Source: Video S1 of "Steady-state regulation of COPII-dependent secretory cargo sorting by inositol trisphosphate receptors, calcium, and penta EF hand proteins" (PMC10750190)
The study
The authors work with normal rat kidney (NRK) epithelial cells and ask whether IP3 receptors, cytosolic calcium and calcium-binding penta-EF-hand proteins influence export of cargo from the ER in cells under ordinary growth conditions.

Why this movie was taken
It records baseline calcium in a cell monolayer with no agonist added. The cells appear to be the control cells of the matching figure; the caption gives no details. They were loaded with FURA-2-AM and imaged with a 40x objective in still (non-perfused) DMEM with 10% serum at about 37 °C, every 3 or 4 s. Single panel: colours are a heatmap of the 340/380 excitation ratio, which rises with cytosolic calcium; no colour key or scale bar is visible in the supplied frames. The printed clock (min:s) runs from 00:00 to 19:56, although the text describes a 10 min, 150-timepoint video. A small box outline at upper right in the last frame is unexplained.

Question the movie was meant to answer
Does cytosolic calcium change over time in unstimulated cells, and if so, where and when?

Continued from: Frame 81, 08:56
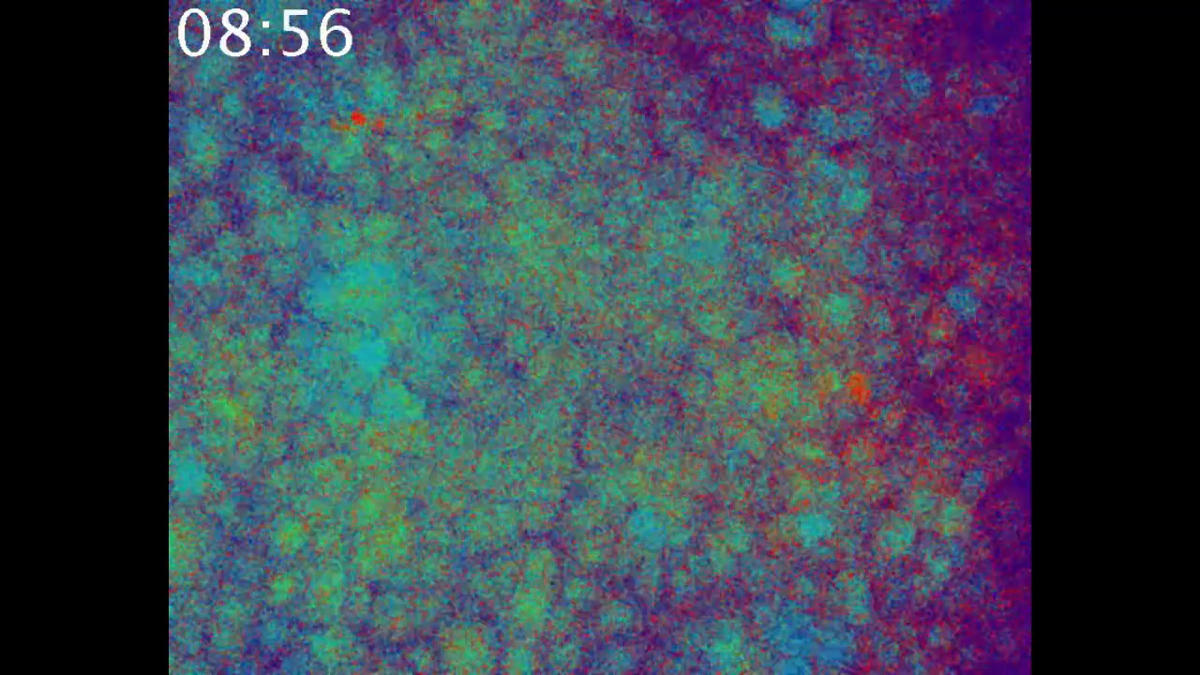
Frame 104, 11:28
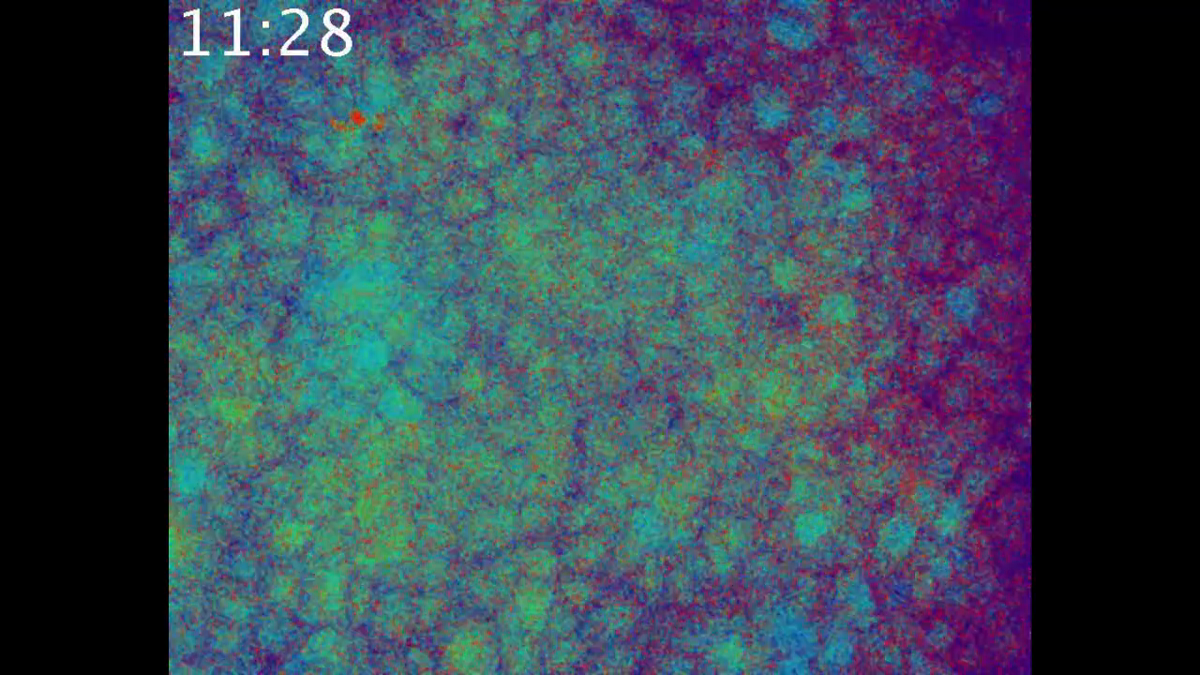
The monolayer falls quiet again as the last cells of the right-hand episode clear their calcium. The small cell still strongly raised at 08:56, and the weaker spots to its right, are back near baseline by 09:20, and no cell fires after that through 11:28. With a view every 4 to 8 s, a pulse as long as those seen so far would not have been missed, except perhaps a weak one in the poorly loaded margin.

This second lull, after the one before 03:32, suggests that signalling comes in bouts. Cells that fired probably need time to refill the ER and free their IP3 receptors from inhibition, but several fired again within 45 s, and cells that had not fired are quiet too. IP3 production or released ATP has therefore probably dropped below threshold.

The right-hand group's centre keeps a slightly higher ratio, as it has since the start, so some of the moderate elevation I noted there at 07:40 may be a stable difference.

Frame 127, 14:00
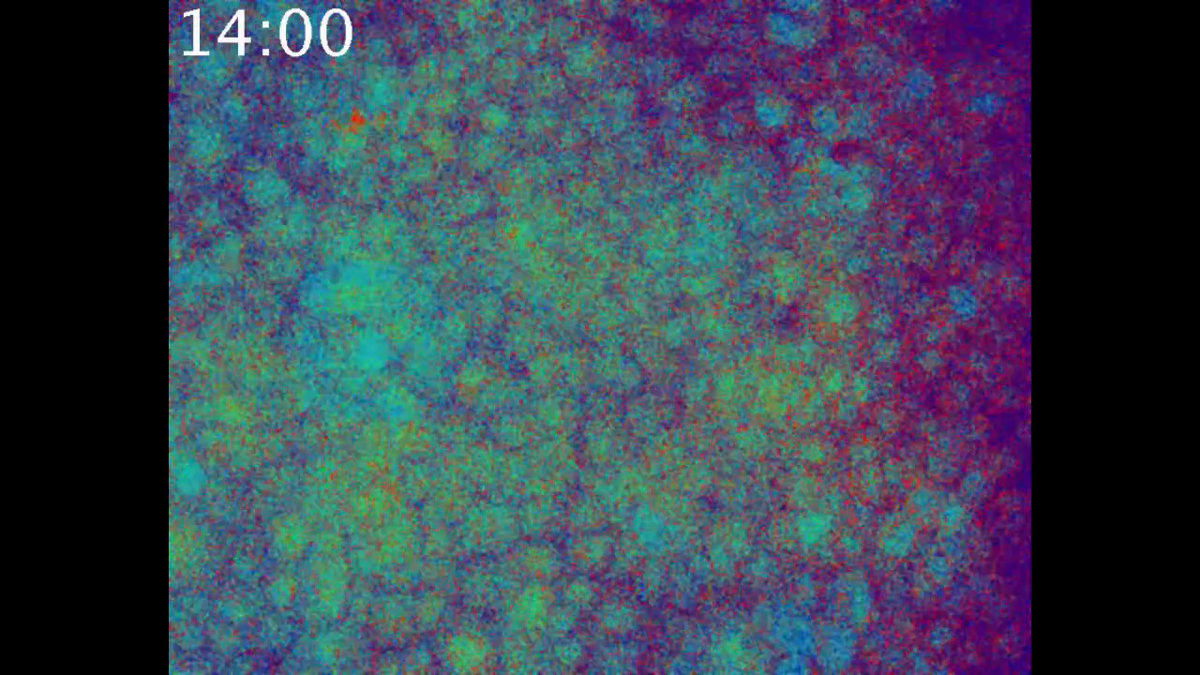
The sheet-wide lull is broken by two single cells, each firing without recruiting its neighbours. A cell just below the right-hand group begins to rise at 12:48, is strongly raised at 13:00 and is near rest again by 13:16. It is the same cell that fired at 06:12, 07:00 and 07:48, so it is intrinsically excitable, probably with a lower threshold for IP3-driven release or more IP3 of its own. A cell in the weakly loaded right margin, also active in the large episode near 08:00, then rises at 13:16, peaks at 13:20 and fades by 13:40. The whole field's ratio also steps up briefly at 13:16 to 13:20, probably illumination, but this cell rises well beyond it.

No group episode has appeared since about 09:20, making this lull in group activity more than twice as long as the one before 03:32. The bouts are therefore irregular rather than clock-like. Because several cells re-fired within about 45 s earlier, ER refilling and receptor recovery alone probably cannot explain more than three minutes without any firing. A drop in IP3 production fits better, perhaps through receptor desensitization or breakdown of released ATP, leaving only the most excitable cells to respond.

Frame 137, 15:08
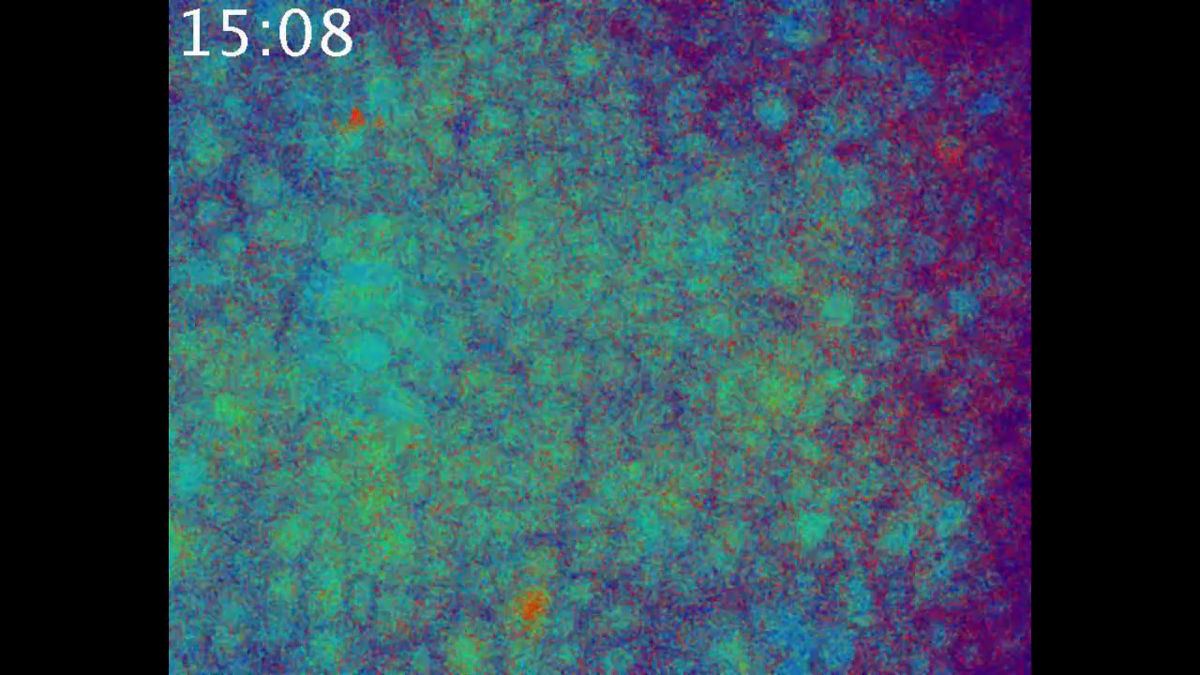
Single cells fire in widely separated places, rather than a neighbourhood firing together. The sheet is quiet at 14:36. At 14:48 the cell just below the right-hand group is strongly raised; it is weaker at 14:56 and at baseline by 15:08. It is the cell that fired at 13:00, now 108 s later, more than twice the 48 s between its pulses during the large episode. By 14:56 two more have joined: one in the weakly loaded upper right margin, which also fired near 07:48 and is at or near baseline by 15:08, and one near the bottom of the sheet, which reaches its peak by 15:00 and holds it at 15:08. Each rises from its own resting level while the surrounding cells stay flat, as expected if IP3 receptors open in one cell and calcium is cleared before neighbours reach threshold.

These cells are too far apart for direct spread to link them. Their close timing could be chance, or a sheet-wide return of weak IP3 drive that only the most excitable cells answer. A longer interval in the repeating cell fits weak drive, since less IP3 usually lengthens the wait between spikes. Coupling may carry signals outward only when neighbours are already primed.

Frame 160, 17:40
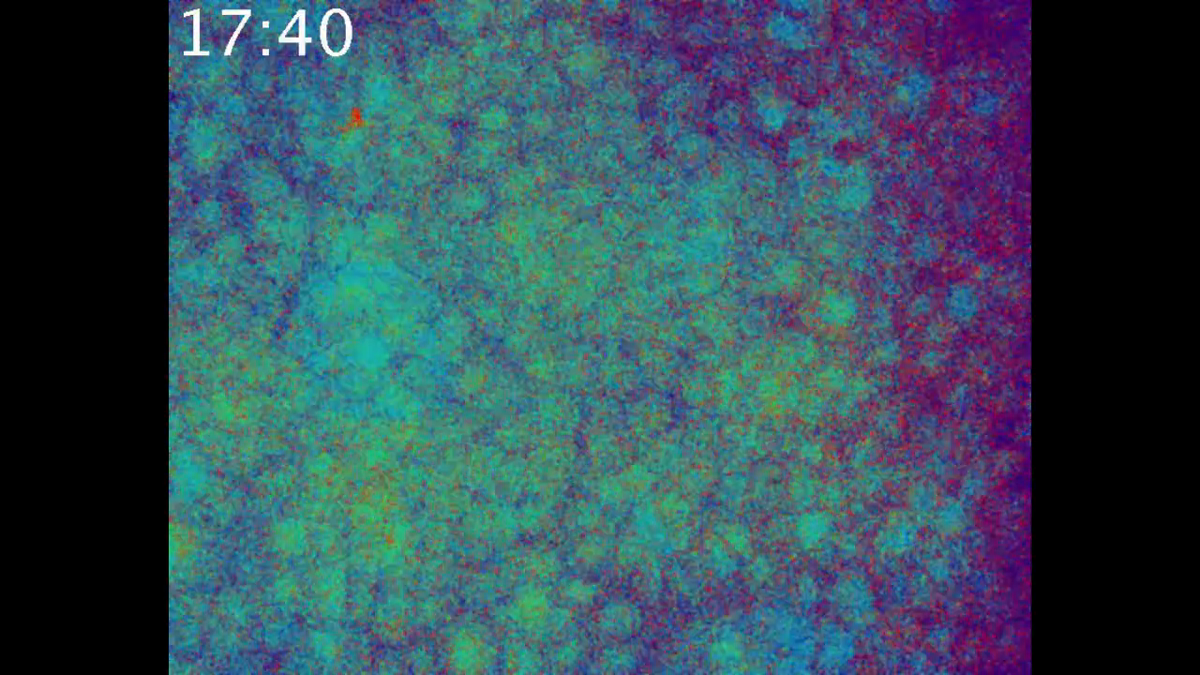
The monolayer goes back to near silence, but two cells stand out. The cell near the bottom of the sheet clears its calcium unusually slowly: it loses half its rise only about 50 s after its peak, is still moderately raised from 16:00 to 16:28, gives a small extra rise in one part of the cell near 17:20 and is close to rest at 17:40. Isolated pulses in other cells lose half their rise in roughly 7 to 20 s. Lingering release, store-operated entry or weak pumping could stretch the recovery, and the late bump suggests that small repeated releases contribute. Its neighbours stay flat throughout, so prolonged high calcium in one cell is not enough to recruit them. They are probably poorly coupled to it or short of IP3.

The cell below the right-hand group that fired at 13:00 and 14:48 fires a third time, from 16:16 to 16:28 with its peak near 16:20, about 92 s after the last. Similar intervals in a cell with silent neighbours suggest a slow, single-cell rhythm set by its own IP3 receptors and ER refilling, though three pulses are too few to prove one. The tiny spot near the top stays at the extreme throughout, so it is not a transient.

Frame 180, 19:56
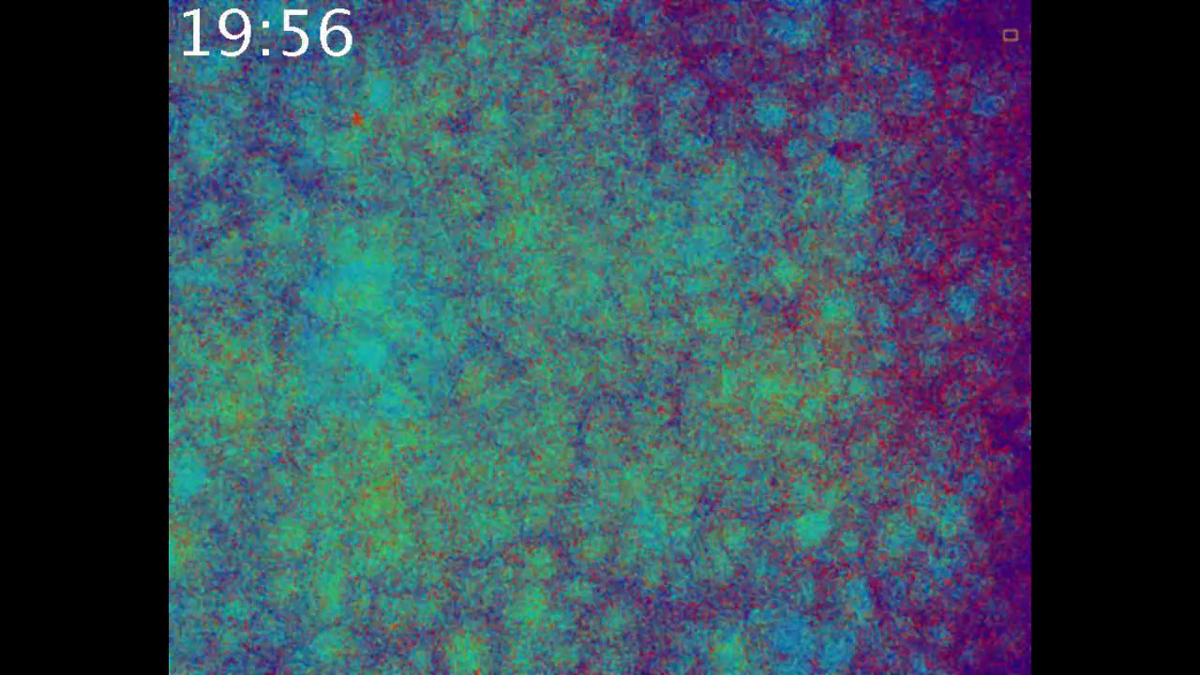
The monolayer ends the recording at rest, with pumping and extrusion balancing leak and influx. No cell or group fires from 17:40 to 19:56; differences between cells keep their pattern, including the stable cluster and the slightly raised right-hand centre. The cell that fired at 13:00, 14:48 and 16:20 misses its next turn: it stays flat for more than three and a half minutes, about twice its usual interval.

The isolated firings therefore did not build into another group episode, and even the most excitable cell has fallen silent, which fits an IP3 drive that goes on weakening rather than returning. All the group episodes came before about 09:20, so a slowly fading stimulus, such as ATP released by handling or fresh serum, could explain the decline. Receptor desensitization or rare, irregular bouts remain possible.

Overall, unstimulated NRK cells do show calcium changes: local, patchy group episodes early, then sparse single-cell pulses. The ratio alone cannot show that IP3 receptors cause them, or whether they affect ER export.

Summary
In resting NRK cells, SERCA pumps and plasma-membrane extrusion keep cytosolic calcium low, and IP3 receptors can release brief pulses from the ER. In this monolayer, without added agonist, local groups fired from 00:00 to about 01:20 and again from 03:32 to about 05:20. Weak firing at the edges of that second bout led into the largest episode from about 05:48. Its firing moved across the sheet from left to right at roughly one cell width every 10 to 15 s, while cells that fired earlier recovered, and it ended by about 09:20. Pulses usually lasted tens of seconds. Many cells fired more than once, often about 45 s apart, and three left-hand positions fired in the same order in successive rounds. No cell fired from about 09:20 to 12:48. After that only single cells did: one three times (13:00, 14:48, 16:20), two in the right margin, and one near the bottom that took until about 17:40 to recover. Nothing fired from 17:40 to 19:56. Ordered recruitment suggests coupling by IP3 through gap junctions or by released ATP, but patchy spread and repeat firing mean each cell's excitability also matters. The movie does not test either mechanism.

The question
The movie answers where and when, but not why. Cytosolic calcium clearly changes in unstimulated cells: at 07:08 and 07:28, different neighbouring cells are raised against the resting sheet seen at 14:00 and 19:56. Between about an eighth and a fifth of the sheet's area fired at least once, depending on the threshold, almost all of it before 09:20. Changes are local and asynchronous; MDCK kidney cells also show spontaneous, asynchronous calcium transients in a resting sheet [PMC13244296]. Opposite changes in adjacent cells rule out illumination alone, although brief whole-field shifts at 07:20 and 13:16 are probably illumination, and a slow sheet-wide fall in ratio could be calcium, bleaching or background. Weak pulses in the poorly loaded margin may be missed. The clock steps of 4 or 8 s fit a recording of about 300 time points every 4 s with some left out, so the stated 10 min and 150 points probably describe a different length of recording. With no calibration, inhibitor or cargo readout, the movie cannot give concentrations, identify the calcium source or show an effect on ER export.

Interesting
1. Group firing stops after about 09:20. Early handling, fresh serum or released ATP may have supplied a fading stimulus, or receptors may have desensitized. The decline is certain within this recording, its cause is not. Longer recordings after a rest period, apyrase, or serum removal and re-addition would test this.

2. One cell below the right-hand group is a candidate pacemaker. It fired about 48 s apart in the large episode (06:12, 07:00, 07:48), ahead of cells nearer the first group, then alone at intervals of 108 and 92 s, while its neighbours stayed silent. The slower rhythm fits weaker IP3 drive. Confidence that it is the same cell is high, that it starts group activity low. Ablating such cells, or uncaging IP3 uniformly, would test whether they set the rhythm or are only the most sensitive.

3. Recruitment skips cells. Some stay near baseline beside firing ones, yet one rounded, low-ratio cell fired at 08:36. Uneven coupling, sensitivity or dye reporting could explain it. Confidence in patchy spread is high. Gap-junction blockers and apyrase with a genetically encoded indicator would separate these.

4. The cell near the bottom took about 50 s to lose half its rise, against roughly 7 to 20 s in other isolated pulses, without recruiting neighbours. Weak pumping, calcium entry or repeated small releases are possible, so prolonged calcium may not be enough to spread a signal. Confidence is moderate, from one cell. Calcium-free medium and store-operated-entry inhibitors would help.

